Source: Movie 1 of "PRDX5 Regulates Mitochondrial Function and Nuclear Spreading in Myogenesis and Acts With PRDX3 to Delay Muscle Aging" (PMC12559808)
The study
The authors study two mitochondrial antioxidant enzymes, PRDX3 and PRDX5, in mouse skeletal muscle. They compare wild-type and knockout mice and primary muscle cells, looking at mitochondria, the position of nuclei, muscle regeneration and ageing.

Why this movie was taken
It is part of the basic description of normal differentiation in culture. Primary myoblasts (muscle precursor cells) from wild-type mice carrying the mt-GFP reporter were induced to differentiate into myotubes (multinucleated muscle cells formed by fusion) in low-serum medium. Green is GFP in the mitochondrial matrix; the caption mentions no separate marker for nuclei. Single panel, time-lapse over 15 h; the frames seen carry no clock, and the frame interval, the hour of differentiation at which filming began and the microscope used for this movie are not stated. Scale bar 20 µm. A white arrow added by the authors marks a place to watch.

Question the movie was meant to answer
Where are the nuclei and mitochondria in wild-type cells during differentiation into myotubes, and do their positions change over time?

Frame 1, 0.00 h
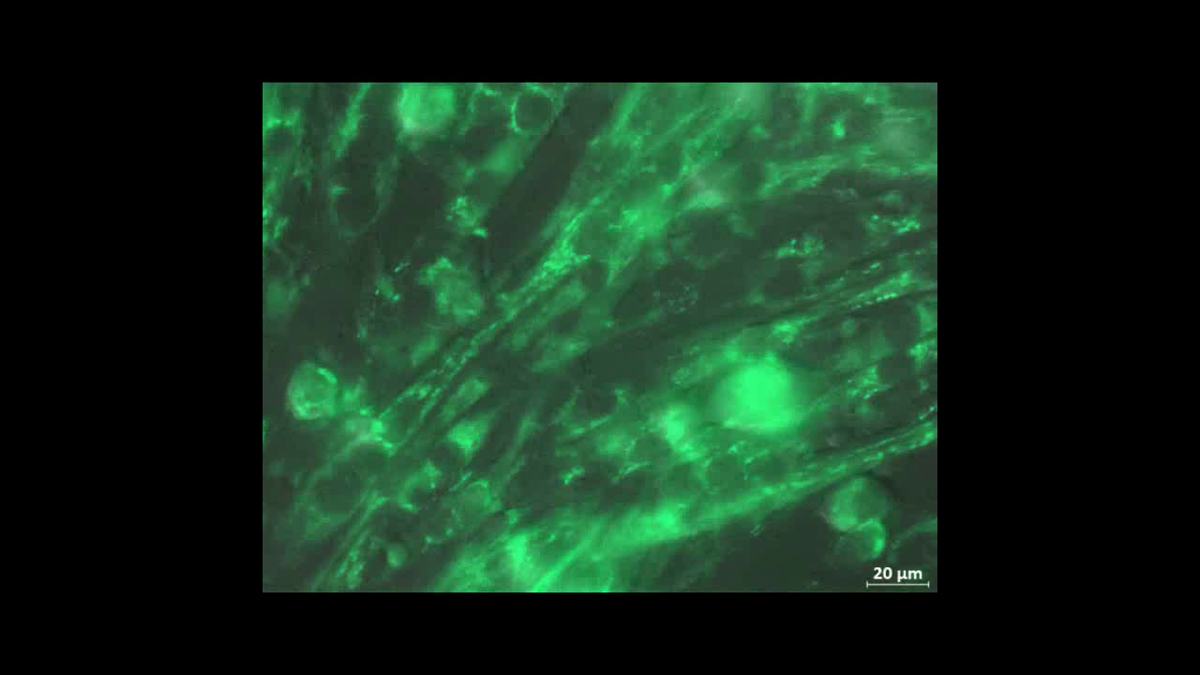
These wild-type muscle cells are already well into differentiation: elongated, myotube-like cells lie side by side with mononucleated and rounded cells among them. In low serum, myoblasts leave the cell cycle, align and fuse, so each myotube inherits many nuclei and pools its mitochondria. From other work, nuclei in young myotubes first gather and line up centrally, moved by microtubules, with kinesin and dynein motors, and later spread out and travel to the periphery; mitochondria use the same tracks. The movie asks whether both keep their places over 15 h.

The matrix GFP shows mitochondria strung in rows along the long axis of the thin myotubes, probably following aligned microtubules, and clustered in patches elsewhere. Nuclei carry no marker, so I infer them from round or oval gaps, roughly 10–15 µm wide, that mitochondria border. Several such gaps sit close together beside the thick, mitochondria-rich band of the lower myotube, suggesting grouped nuclei, though vacuoles or gaps between cells could look similar, and overlapping cells hide which gaps share a cytoplasm. The intensely fluorescent rounded cells probably sit above the focal plane, so their blur cannot be read as extra mitochondria; they may be unfused, detaching or dying. A single frame cannot show whether fusion or nuclear movement is under way.

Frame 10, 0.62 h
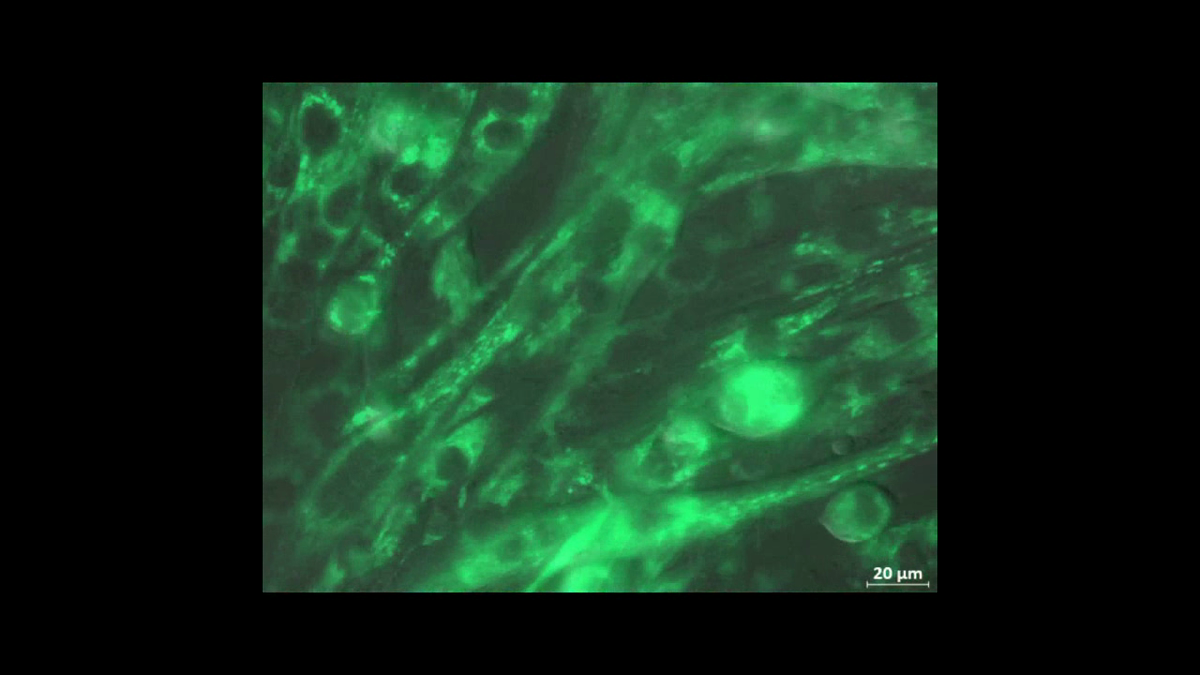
Mitochondria in the diagonal myotube are being redistributed along its length: their dense, granular cluster slides about 35 µm along the cell's axis. The frames are blends of only about five recorded images here; if the 15 h is evenly shared among recorded images, this is probably nearer 0.4 than 1 µm per minute. A neighbouring rounded cell travels about 30 µm the opposite way, so stage drift cannot explain both. Microtubule motors could carry the mitochondria, but the whole group advances together, so bulk flow of cytoplasm or contraction and sliding of the myotube is equally possible. The rounded cell may be crawling or being pulled by moving neighbours.

In the upper-left cells, mitochondria now outline several oval gaps, consistent with perinuclear rings, and some gaps shift over successive frames. Focus also changed, shown by the sharper rim of the large rounded cell, so clearer rings need not mean new mitochondrial recruitment. At the left end of the lower myotube, mitochondria frame one clear oval gap with fainter ones beside it midway through the interval, before haze covers them again. Their later loss is therefore probably focus, and grouped nuclei remain possible there. No fusion can be confirmed.

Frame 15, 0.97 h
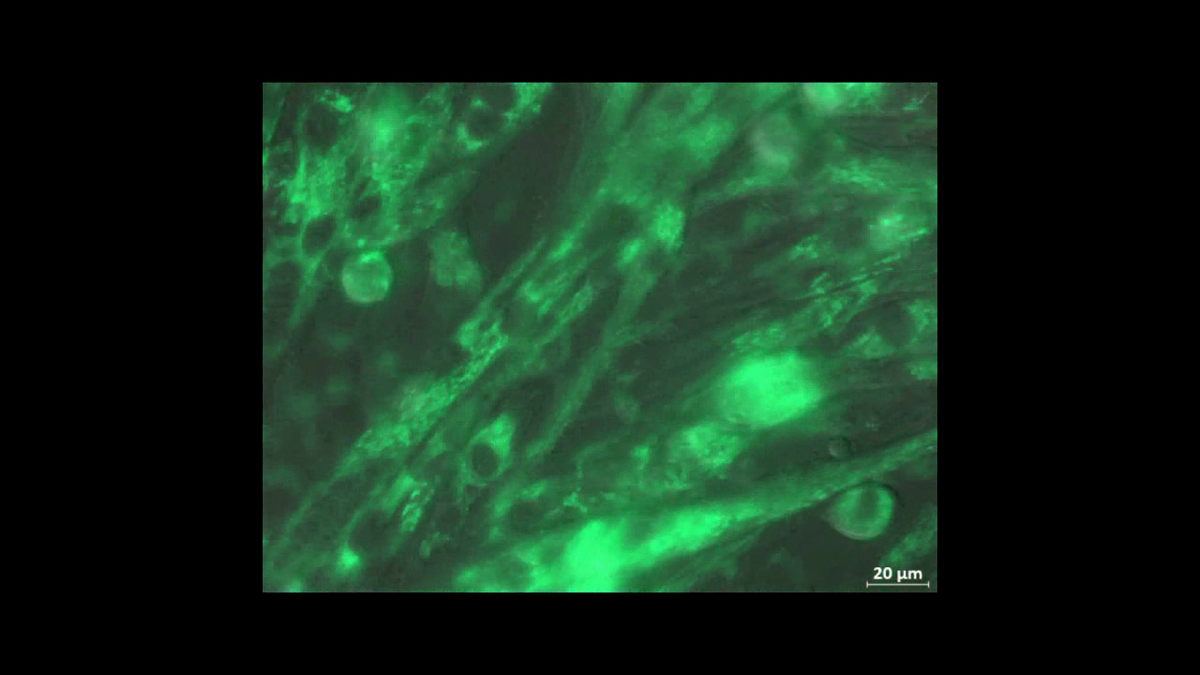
The cells here mostly carry nucleus and mitochondria together as they move. In the clearest single cell, next to the diagonal myotube, one oval gap of about 10 µm, probably the nucleus, keeps its mitochondrial cap while both shift about 10 µm sideways, mostly in the second half of the interval. That favours movement of the whole cell over nuclear transport inside it.

In the diagonal myotube, the near end of the mitochondrial cluster moves only about 6 µm, so the earlier glide has slowed. Mitochondria in a thin neighbouring process advance along it until its blunt end lies against the cluster. This could be an extending or retracting cell tip making contact; with no membrane marker, fusion is not shown.

The small rounded cell travels about 10 µm toward the upper-left cells and becomes rounder as a fine strand behind it disappears, perhaps a retracting tail. Gaps among those cells rearrange too quickly to track as individual nuclei, and focus shifts contribute.

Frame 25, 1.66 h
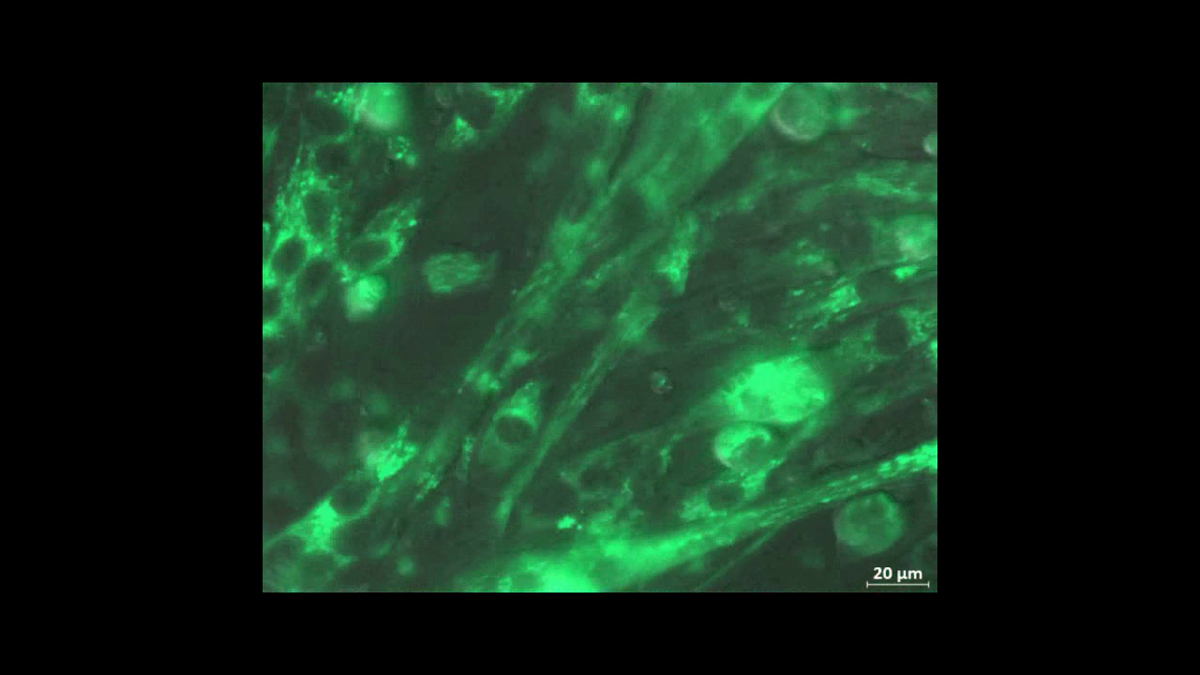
The mitochondrial band along the diagonal myotube is coming apart, probably because it spans more than one cell. It first narrows behind a blunt, dense group. That group barely moves at first, then travels some 45 µm along the band while the band splits and a second group gathers farther along, moving the same way. A dark oval gap, perhaps a nucleus, now lies between them. Retraction of a loosely attached cell end fits this collective movement and the dim track left behind, although transport within one cytoplasm is possible. I therefore correct my earlier reading of a single myotube's cluster; the contact I noted there did not last.

The neighbouring single cell moves about 14 µm the other way, its presumed nucleus still capped by mitochondria on the same side, again favouring whole-cell movement. The small rounded cell has stopped beside the upper-left group, where from about 1.4 h it shrinks and brightens and loses its smooth rim. Early death would fit; joining its neighbour would too, but no fusion is shown. Among the upper-left cells, mitochondria outline several adjacent gaps more sharply, consistent with perinuclear rings, though focus contributes.

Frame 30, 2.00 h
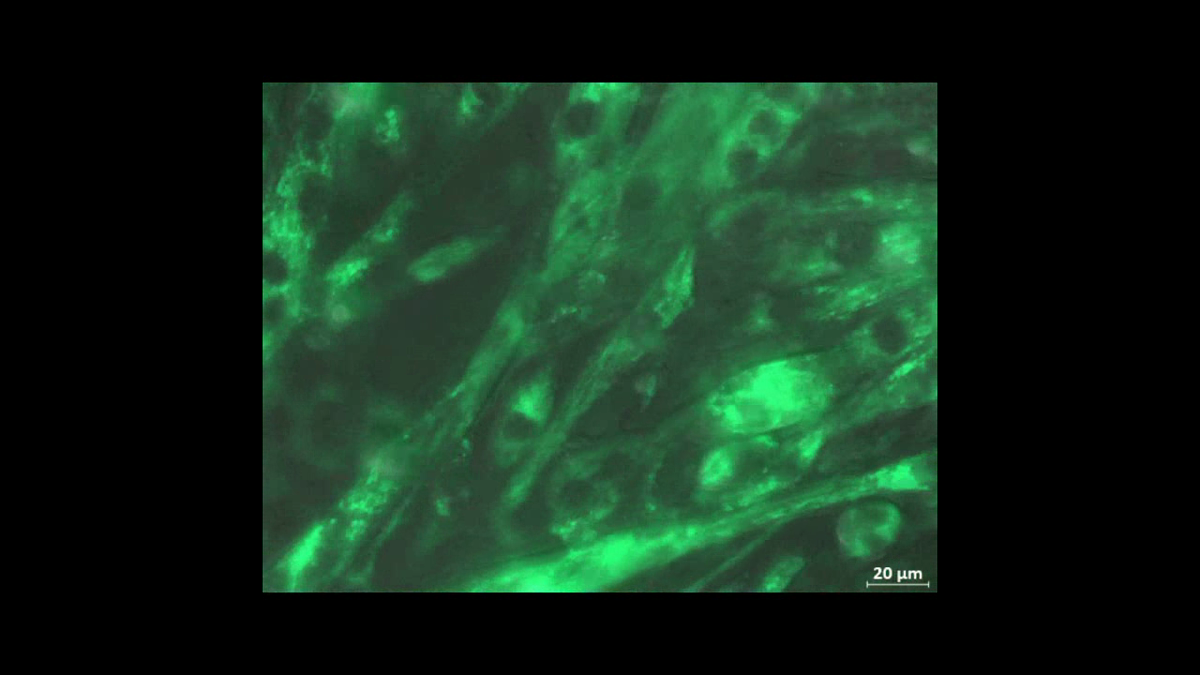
The muscle cells reshape and slide past one another while several presumed nuclei barely move. In the large cell on the right, one oval gap stays within 2–3 µm as mitochondria around it rearrange, so it also serves as a check against stage drift. The single cell beside the diagonal band likewise keeps its gap nearly fixed and its mitochondria capped on the same side.

Beneath the brightest cell, a rounded neighbour loses its curved mitochondrial rim. One cap shifts about 8 µm outward, while a separate patch moves about 20 µm the opposite way. The rounded cell may be flattening, or two overlapping cells may be separating. Beside the upper-left group, the shrunken rounded cell fades to a faint remnant, so death now fits best, and the ring-shaped cell next to it stretches into a spindle.

In the diagonal band, both mitochondrial groups keep advancing the same way, by about 10–16 µm, and two or three gaps show between and beside them, perhaps grouped nuclei. In a separate spindle-shaped cell to its right, the upper mitochondrial group shifts about 7 µm toward the cell's long lower process. Near the broad upper cell, two adjacent gaps appear as a rounded cell leaves, perhaps paired myotube nuclei, although uncovering and refocusing could explain their appearance.

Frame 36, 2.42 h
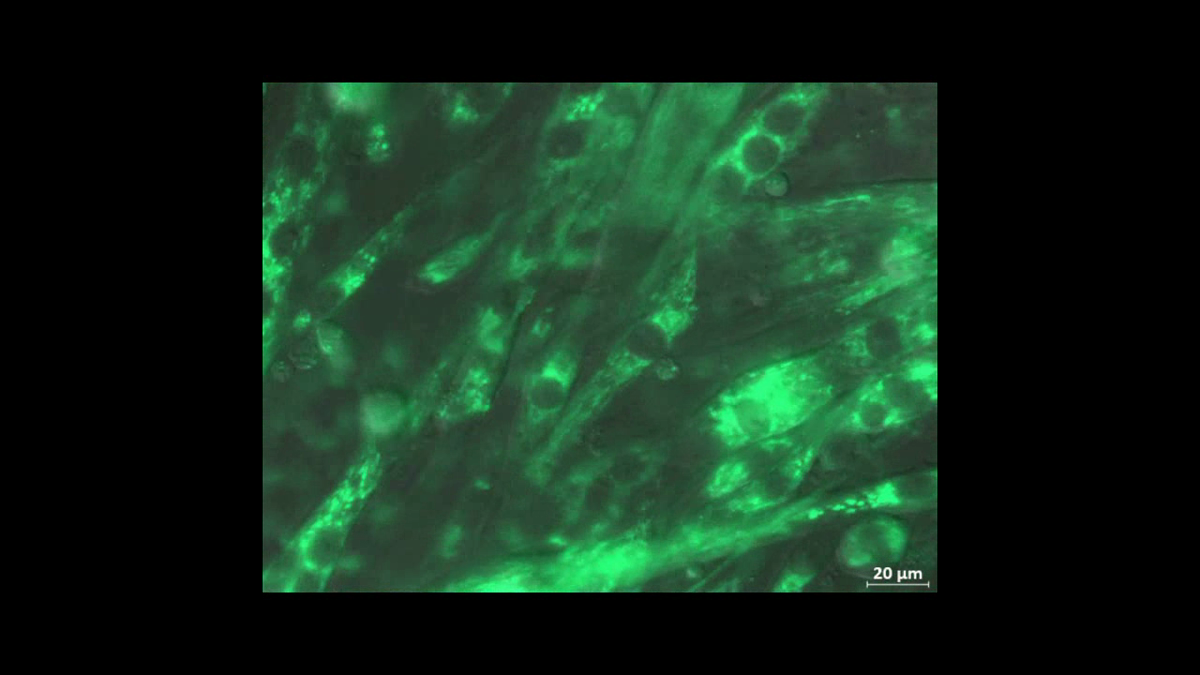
Nuclei with their mitochondria now appear to travel along the cells' long axes. In the broad upper cell, two adjacent gaps shift together by about 8–10 µm, and a third follows behind. Mitochondria outline the middle gap almost completely, which supports a row of myotube nuclei, although sharper focus contributes. Their common movement fits sliding of the whole cell as well as motor-driven nuclear transport. On the right, another ringed gap advances about 10 µm toward the brightest cell, while the nearby reference gap shifts only 2–3 µm.

Toward the thin end of the lower myotube, the mitochondrial strand progressively resolves into beads 1–2 µm across. Fission, swelling or stretching of the process could cause this; refocusing may exaggerate it.

In the spindle-shaped cell, the upper mitochondrial group moves another 10 µm, and mitochondria now flank both sides of a single dark gap, as expected for one cell with a central nucleus. In the diagonal band, the two mitochondrial groups draw together into one tube-shaped cell, where a ring of mitochondria frames a gap. The splitting I saw there did not last.

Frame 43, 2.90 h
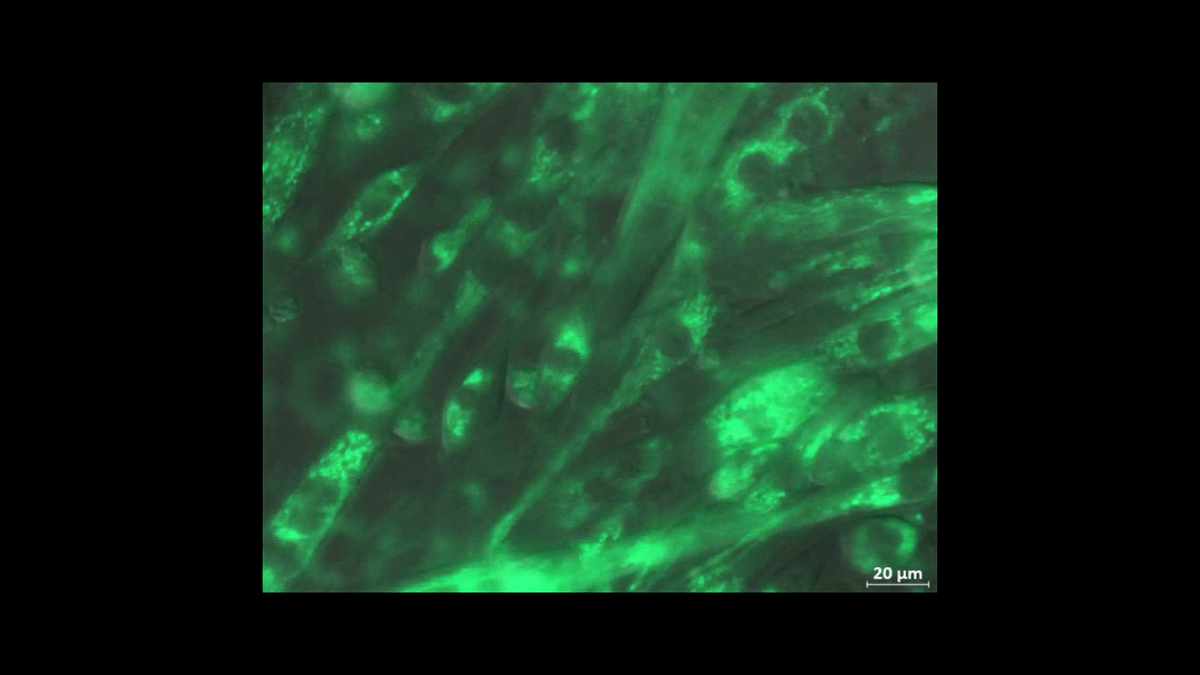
The spindle-shaped cell beside the former diagonal band is elongating around its presumed nucleus. Between about 2.5 and 2.8 h its lower process thins and lengthens by roughly 25 µm, while the dark gap shifts about 10 µm the other way, with mitochondria still on both sides. This strengthens the single-cell reading. Polarised crawling or traction from neighbours could stretch it; its tip now lies near the lower myotube, but nothing shows fusion.

In the tube-shaped cell formed from the diagonal band, mitochondria pack into its blunt upper end and frame at least two gaps below, the first sign of several nuclei there.

In the broad upper cell, the two nucleus-like gaps separate from about 14 to 22 µm, mainly in the last frames. The ring around one opens into a crescent, yet mitochondria still bridge the gaps. Nuclear spacing within one cytoplasm, cell stretching or two cells parting all fit.

At left, a spindle-shaped cell glides about 20 µm along its axis, and mitochondria come to outline its interior, partly through refocusing. The right-hand reference gap stays nearly fixed.

The lower myotube's beads merge into a patch by 2.63 h, so I withdraw any suggestion of lasting fission.

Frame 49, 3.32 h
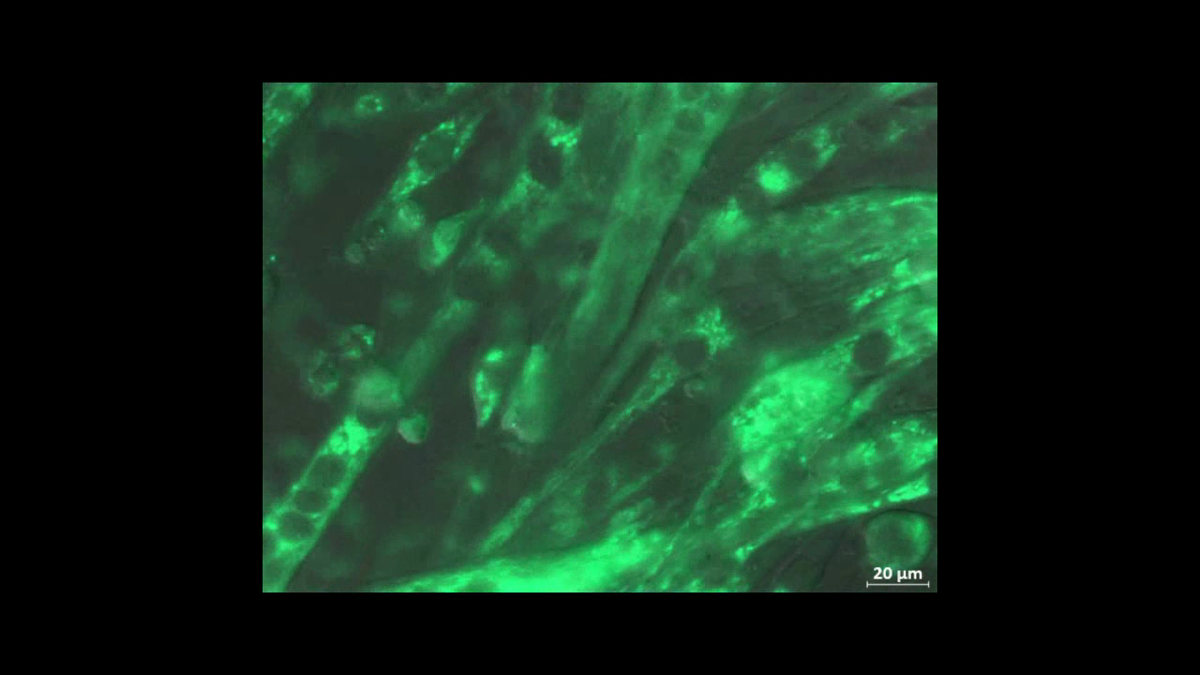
The clearest myotube-like arrangement so far is in the tube-shaped cell ending beside the small rounded cells. Mitochondria come to frame at least three oval gaps about 10 µm apart, with cross-bridges between them. This fits nuclei lined up in shared cytoplasm, an early myotube stage known from other work. The cell's outline hardly moves, so internal rearrangement or refocusing probably revealed the row; hidden cell boundaries remain possible.

In the thick neighbouring myotube, the mitochondrial front advances about 24 µm, mostly early in the interval, then slows. Because the front is broad and diffuse, extension of an overlapping cell or bulk cytoplasmic flow fits better than transport of individual organelles.

The left spindle cell glides another 24 µm, carrying its presumed nucleus and mitochondria together, while the right-hand reference gap shifts only 2–3 µm.

In the broad upper cell, one gap is lost as a compact bright body appears, weakening my nuclear-row reading there. The capped single cell elongates into a dense fusiform body against the thick myotube's tip, its gap no longer resolved; fusion is not shown.

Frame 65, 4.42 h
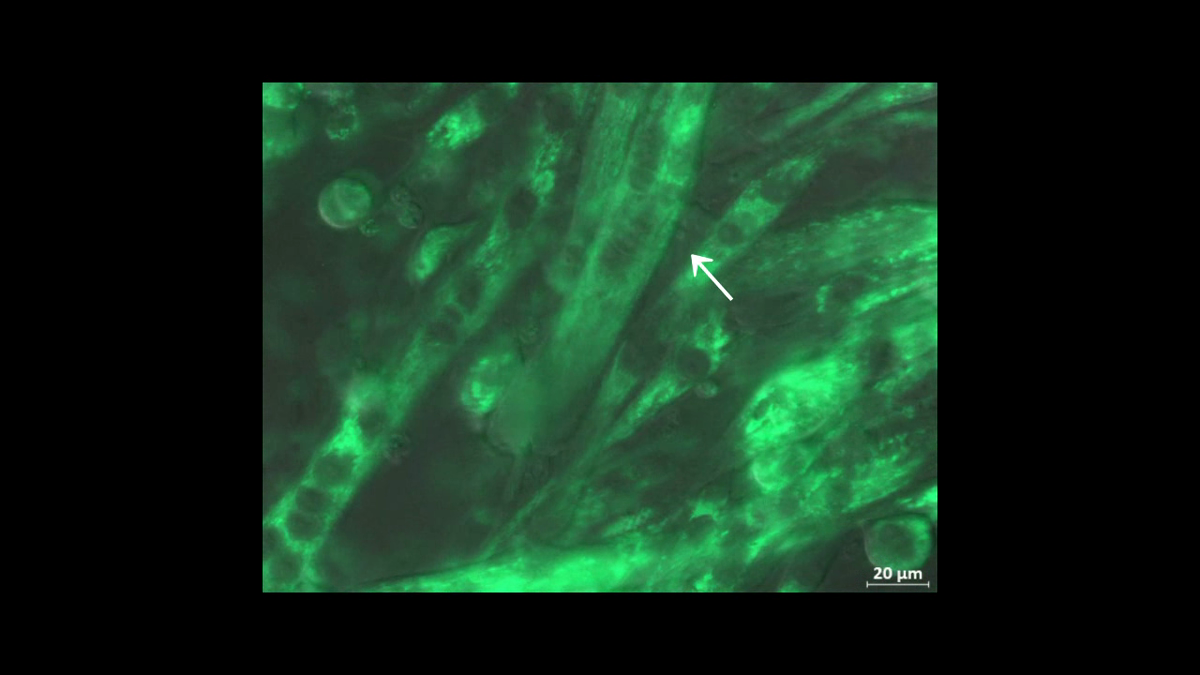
In the thick myotube, several presumed nuclei now appear to move together toward its blunt lower end, the stretch the authors' arrow follows for about 18 µm. Playback slows about threefold when the arrow appears, near 3.46 h, so speeds before and after cannot be compared by their labels. From 3.87 h, mitochondria frame closely spaced gaps with thin partitions between them, and these advance slowly, roughly 5–8 µm by 4.42 h; their earlier path is too blurred to trace. Motor-driven nuclear transport would fit, but mitochondria beside them shift the same way at first, so cytoplasmic flow or sliding of the whole myotube remains possible, and refocusing helps reveal the gaps.

At its tip, the once-capped cell loses its dense mitochondrial body; by about 3.9 h an even haze there runs into the myotube without a visible break. Fusion and mixing of mitochondria would look like this, but so would the cell spreading or leaving focus. Beside it, another elongated cell rounds up.

By contrast, the gaps in the left tube-shaped myotube stay within about 3 µm, their mitochondrial cross-bridges intact, which strengthens the nuclear-row reading. In the broad upper cell, the compact bright body spreads into a mitochondrial bridge between two gaps, so I restore my row interpretation there.

